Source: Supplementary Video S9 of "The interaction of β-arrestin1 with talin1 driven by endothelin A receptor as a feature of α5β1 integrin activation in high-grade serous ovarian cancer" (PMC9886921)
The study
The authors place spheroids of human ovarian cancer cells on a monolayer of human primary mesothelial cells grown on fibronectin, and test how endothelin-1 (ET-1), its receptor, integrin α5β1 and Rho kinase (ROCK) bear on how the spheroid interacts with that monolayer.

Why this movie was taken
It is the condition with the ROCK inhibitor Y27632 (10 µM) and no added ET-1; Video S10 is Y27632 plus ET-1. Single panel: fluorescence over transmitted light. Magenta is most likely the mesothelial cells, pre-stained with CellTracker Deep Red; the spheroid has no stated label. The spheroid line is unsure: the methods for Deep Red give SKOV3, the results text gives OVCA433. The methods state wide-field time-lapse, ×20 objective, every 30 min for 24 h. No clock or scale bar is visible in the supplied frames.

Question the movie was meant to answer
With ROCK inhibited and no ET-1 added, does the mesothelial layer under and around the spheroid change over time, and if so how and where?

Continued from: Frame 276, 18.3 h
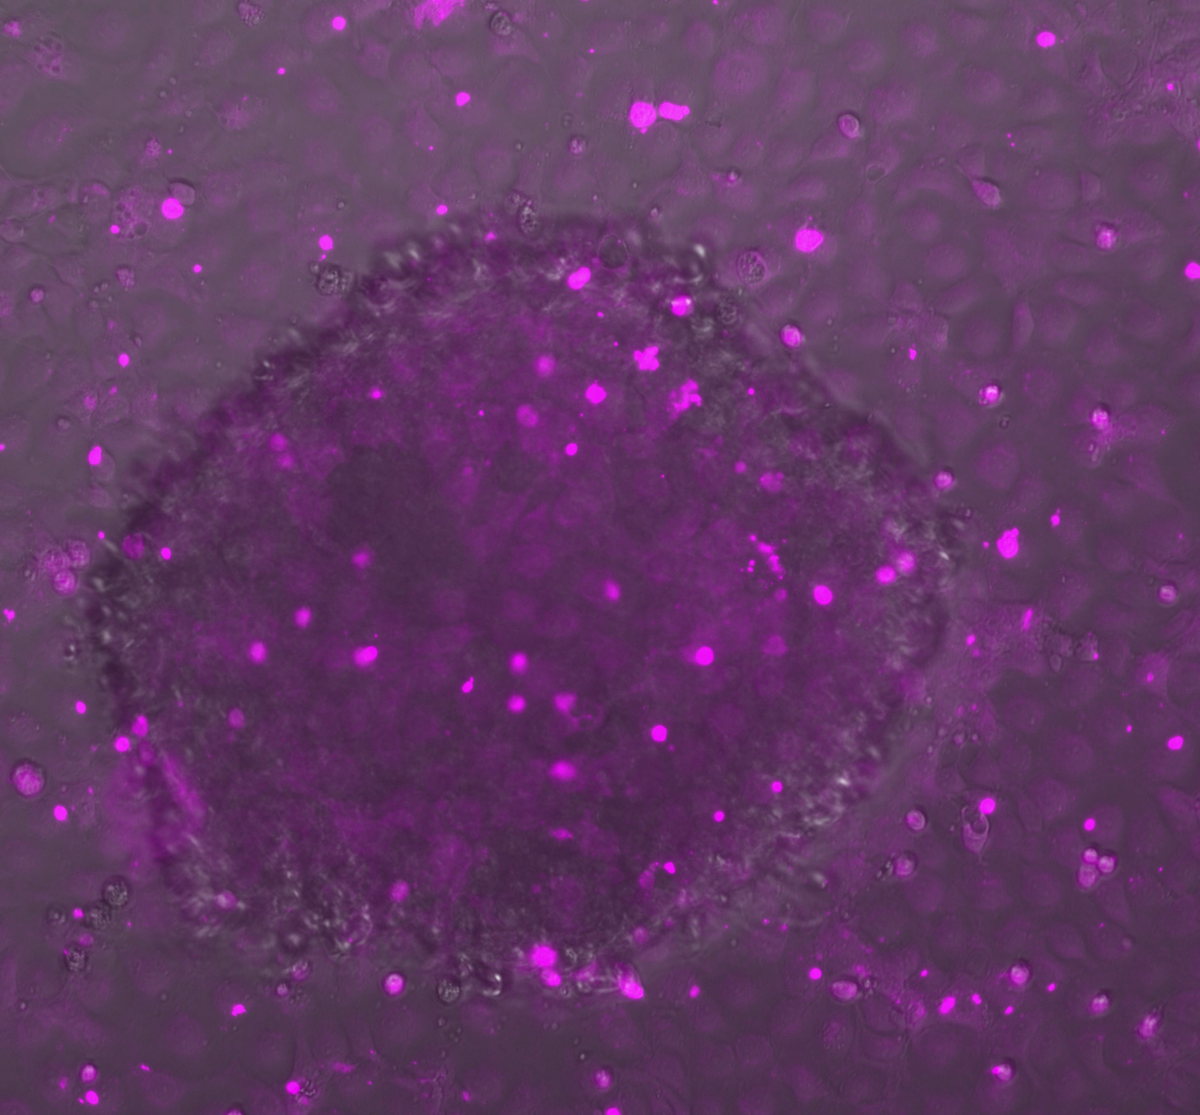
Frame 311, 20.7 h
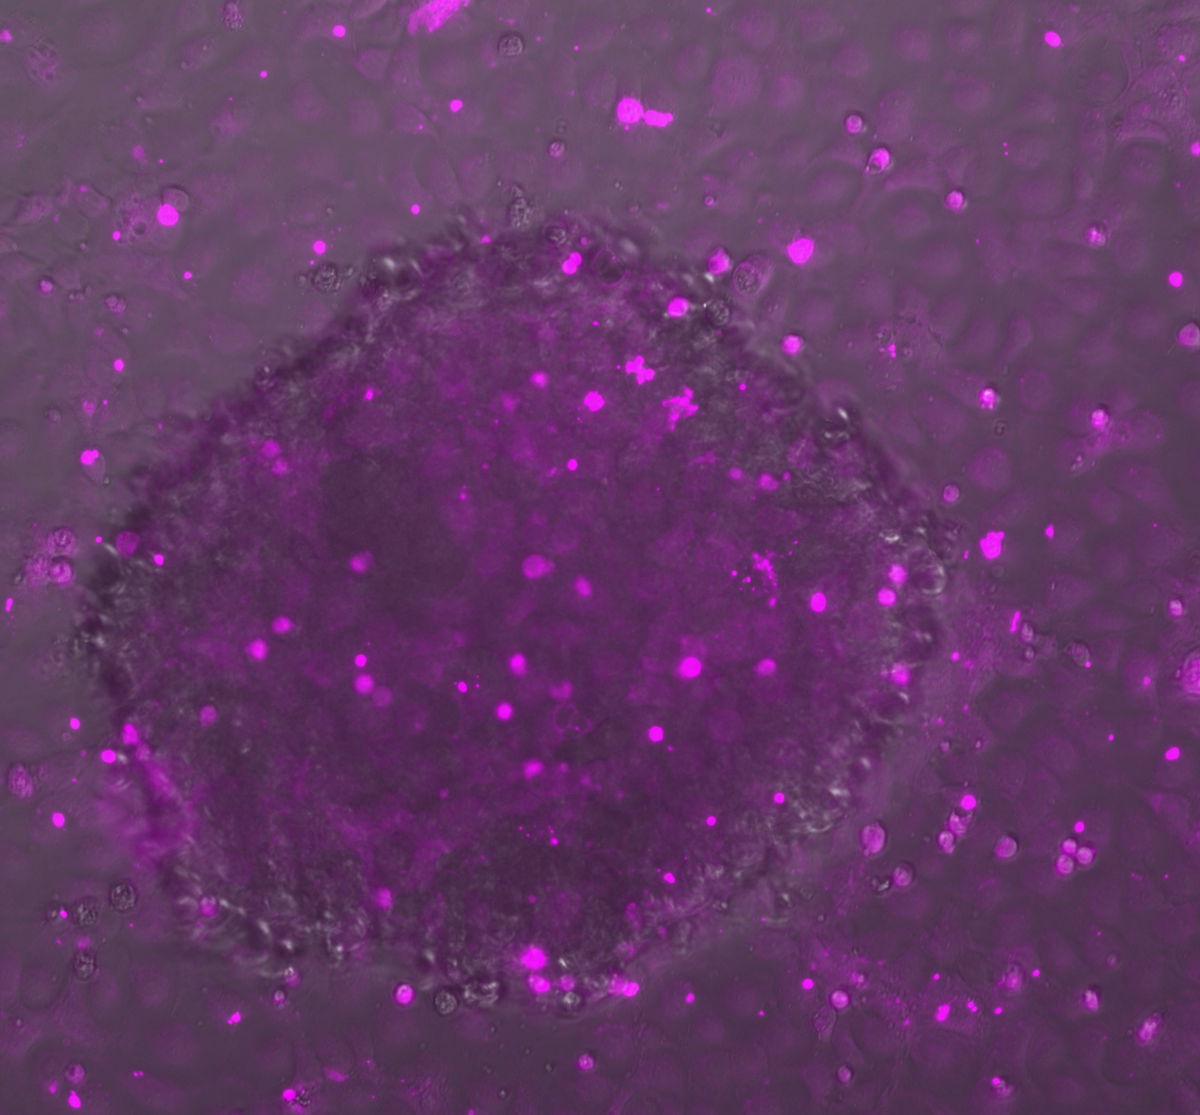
The mesothelial layer continues to open beneath the spheroid, most visibly under its lower part. That gap grows by about a third, extending to the right, while an elongated labelled body on its upper margin breaks into fine specks, probably a dead edge cell disintegrating. The left-central gap also widens slightly, with its compact body still on the margin. Retreat of living cells and loss of dying ones thus seem to work together.

Single cells round up elsewhere too. Just inside the right rim, a cell barely visible at 18.7 h draws into a compact, strongly labelled oval by about 19.5 h, and a dim oval farther inward brightens more slowly. Near the centre another appears in the last step, quickly enough for mitotic rounding, though detachment would look similar. In the open layer beyond the upper-right rim, a tapered cell loses its extension and its neighbour also rounds, and beyond the lower-right rim a cell with large, unlabelled vacuole-like spaces contracts into rounded bodies. Rounding therefore does not require spheroid contact; Y27632 or culture stress could act on the whole sheet.

Unlabelled cells bulge at the right rim from about 19.5 h, but the spheroid does not spread. Clearance remains patchy and confined to its underside.

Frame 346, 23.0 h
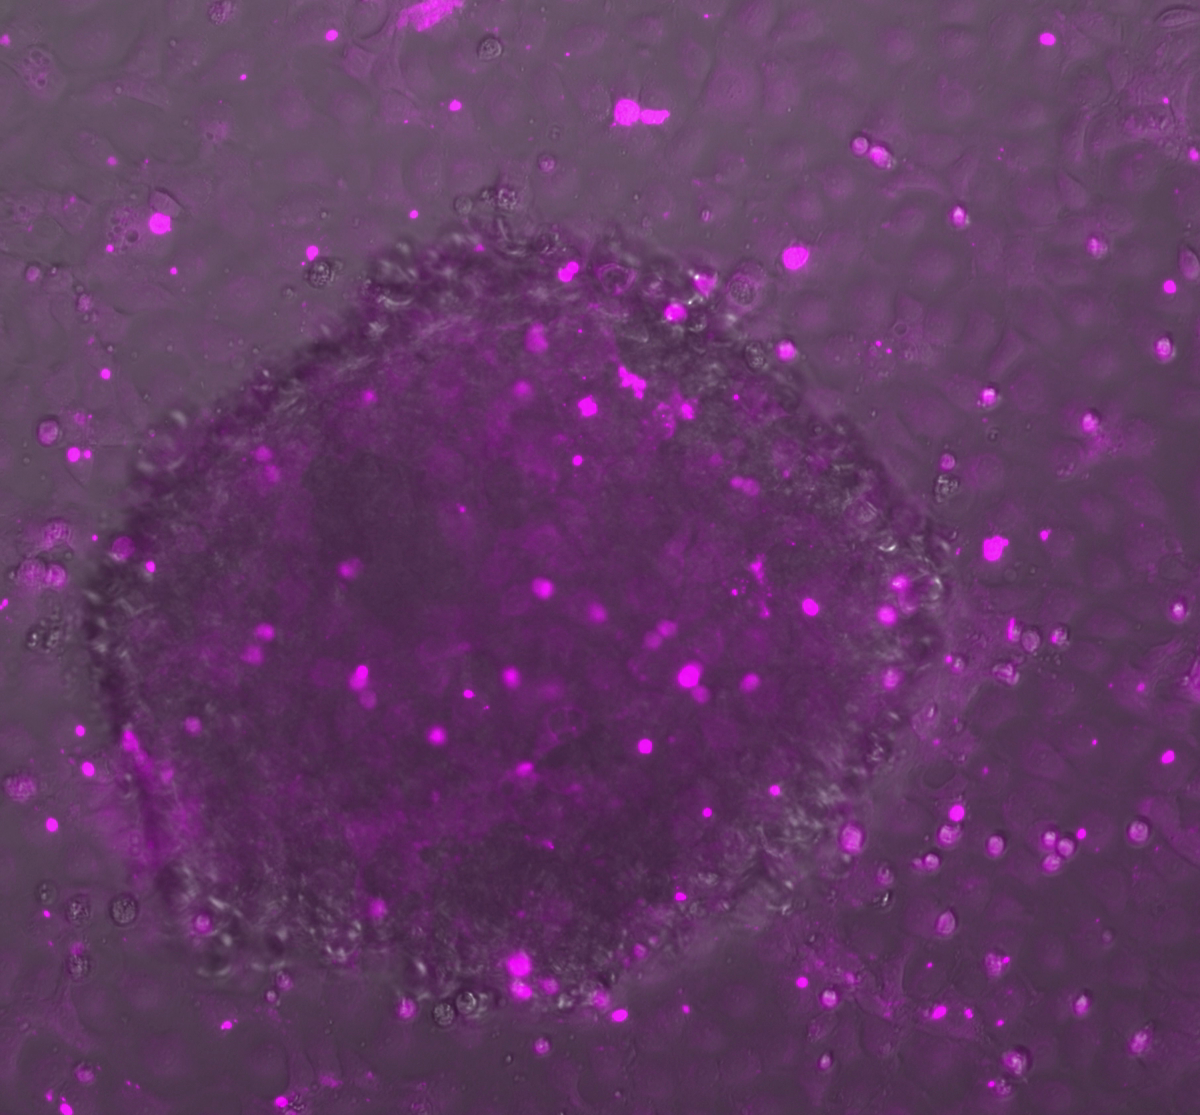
Near the end of the day, the mesothelial layer has several openings beneath the spheroid, and they are still growing. The left-central and lower gaps each enlarge by about a sixth, the upper-right one by about a fifth, and above the centre a new dark space starts as a spot at about 22.1 h and nears one cell's area by 23.0 h. Outside the rim no comparable opening forms.

In the open layer beyond the lower-right rim, one flat cell becomes outlined at about 21.5 h and draws steadily into a compact oval by 23.0 h. It touches no spheroid, which argues for a sheet-wide cause. Similar rounding in the study's untreated movie suggests that Y27632 is not required.

Right of centre beneath the spheroid, a dim patch at about 21.5 h is two bodies side by side by 21.9 h. The speed suits division, but one is brighter, so two neighbours rounding in turn could look alike. Closer to the centre, a rounded body travels leftward by about one cell's width or more past its neighbours, probably carried by moving cells or lying above them. At the lower rim, a labelled body separates outward, perhaps a loosened mesothelial cell. The spheroid does not spread.

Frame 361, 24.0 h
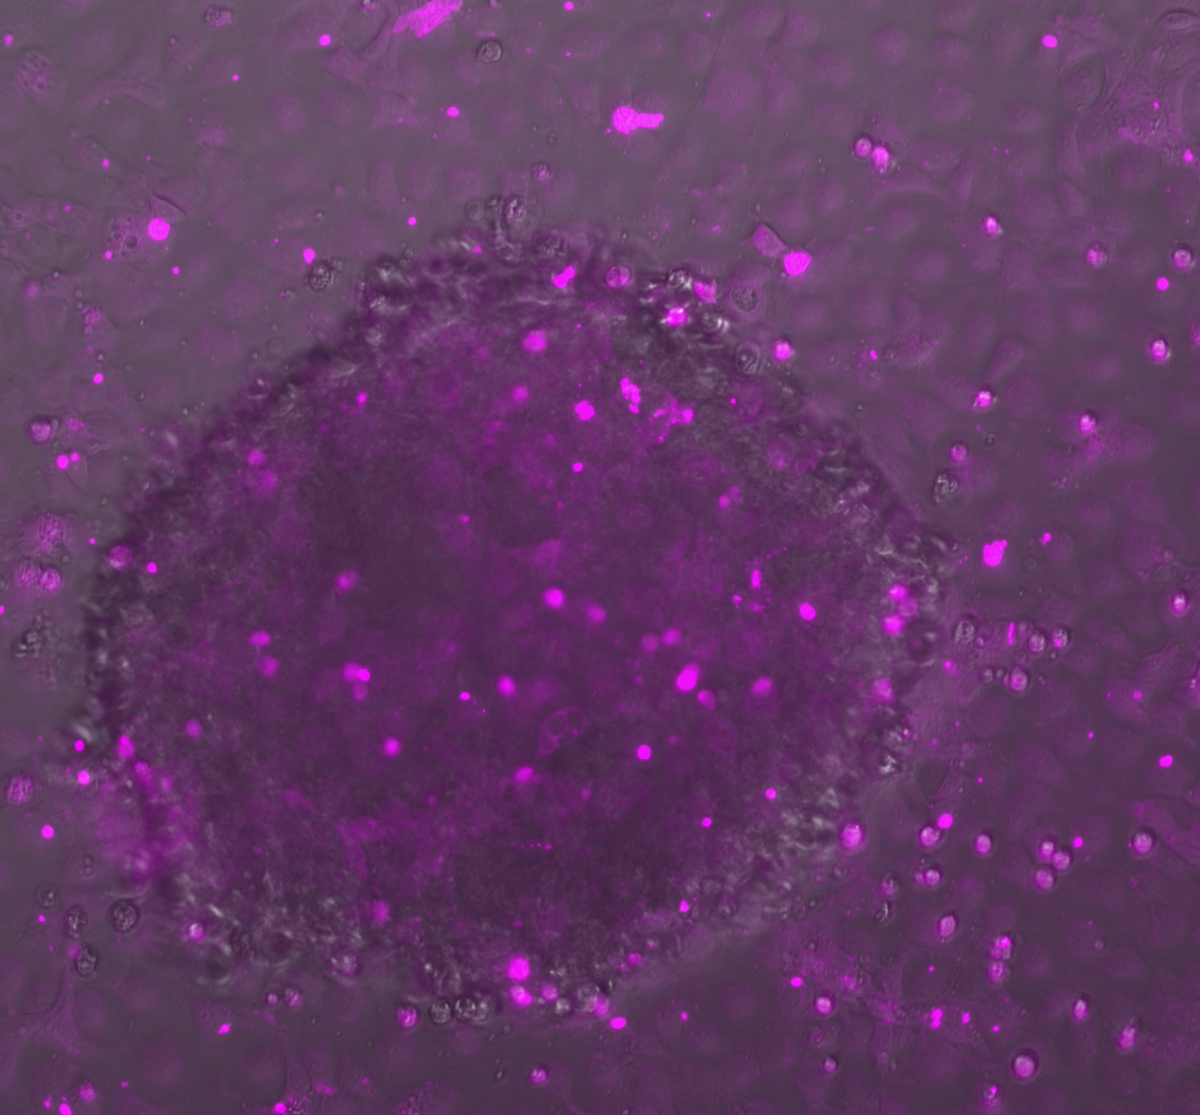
The mesothelial barrier ends the day partly cleared beneath the spheroid and continuous around it. The newest gap, above the centre, is now rounded, sharply edged and about one cell or slightly more in area, with a brighter cell drawn along its lower edge. The left-central gap has stopped growing over this last hour but remains the largest clean opening. Beneath the upper-right spheroid, a rounded labelled cell takes on an angular, branched outline from about 23.3 to 23.7 h; it lies on the border of the upper-right gap, so it is probably re-spreading or being stretched there, though breakup is possible. The travelling rounded body keeps moving leftward without visibly tearing the layer, so it may lie above it.

Outside the upper-right rim, an angular cell appears by 23.7 h beside an older rounded body, either retracting or drifting in. An unlabelled, granular cell abruptly appears just beyond the right rim, probably shed from the spheroid, which has not spread.

Over 24 h, the left-central gap has grown about sevenfold and the lower opening has become nearly as large. Slow, patchy clearance thus proceeded with ROCK inhibited and no added ET-1; how far the drug slowed it needs matched controls.

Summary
Mesothelial cells form a barrier that, in other work, tumour spheroids open by gripping the matrix and pulling with actomyosin force (PMC8337086). Here, with ROCK inhibited and no added ET-1, the spheroid does not spread; its dark core shrinks by roughly a tenth over 24 h. The layer beneath it nevertheless opens in patches.

A dye-free gap of about one cell's area lies left of centre at 0.0 h, is one sharply edged opening by 5.5 h and is about seven times its starting area by 23.0 h. Gaps near the lower rim coalesce between 6 and 11 h and nearly match it by the end, and a smaller one inside the upper-right rim also grows. A central gap instead opens by 0.8 h and closes to a slit by about 7.5 h. From about 3 h, mesothelial cells round up singly beneath the spheroid, and from about 7 h in the open layer too. Some fragment, as right of centre by 12.1 h; division is unproven. The spheroid sheds probable tumour cells at its lower-left edge by 17.0 h.

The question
Yes, the layer changes, and mainly beneath the spheroid. Compare the left-central footprint at 0.0, 6.3, 13.3 and 24.0 h, and the lower footprint at 8.3, 11.0 and 23.0 h: sharply bounded, dye-free openings widen slowly while cells at their edges remain labelled. By 24.0 h they cover roughly 8% of the footprint. Around the spheroid no cleared margin forms, although rounded cells accumulate beyond its lower-right rim. Dye fading and focus cannot explain sharp-edged gaps among in-focus cells, but unlabelled tumour cells could fill them, so bare fibronectin is not shown.

In the study's untreated movie, gaps also widen and finally occupy roughly a quarter of a smaller spheroid's footprint. Thus Y27632 may slow or limit clearance but does not abolish it. With one spheroid per condition, different spheroid sizes and no stated clock, that comparison is only suggestive.

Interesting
First, gaps in the same footprint have opposite fates: the central one closes by about 7.5 h while the left-central one widens. Mesothelial cells can reseal small gaps with ROCK inhibited, so persistent gaps may be those where tumour cells have attached to the matrix. The fates are clear; the cause is a guess. Labelled tumour cells, confocal sections and traction imaging would test this.

Second, mesothelial cells round up well away from the spheroid, and refractile rounded cells nearly double beyond the lower right by 24.0 h. One there, and one beneath the spheroid, contain vacuole-like unlabelled spaces from about 10–11 h. Similar rounding in the untreated movie points to culture stress or normal turnover more than to Y27632 alone. Spheroid-free layers with and without drug, imaged with nuclear and caspase reporters, would separate these.

Third, a strongly labelled band at the lower-left rim, ring-shaped for much of the movie and about two cells wide, persists from 0.0 to 24.0 h, and the shed tumour cells leave from beside it. Mesothelial cells may be lifted or folded there, or wrapped around tumour cells, since it predates the filming. The ring is clear; its structure is a guess. Optical sections with fibronectin and tumour-cell labels would show whether the sheet has left its matrix.

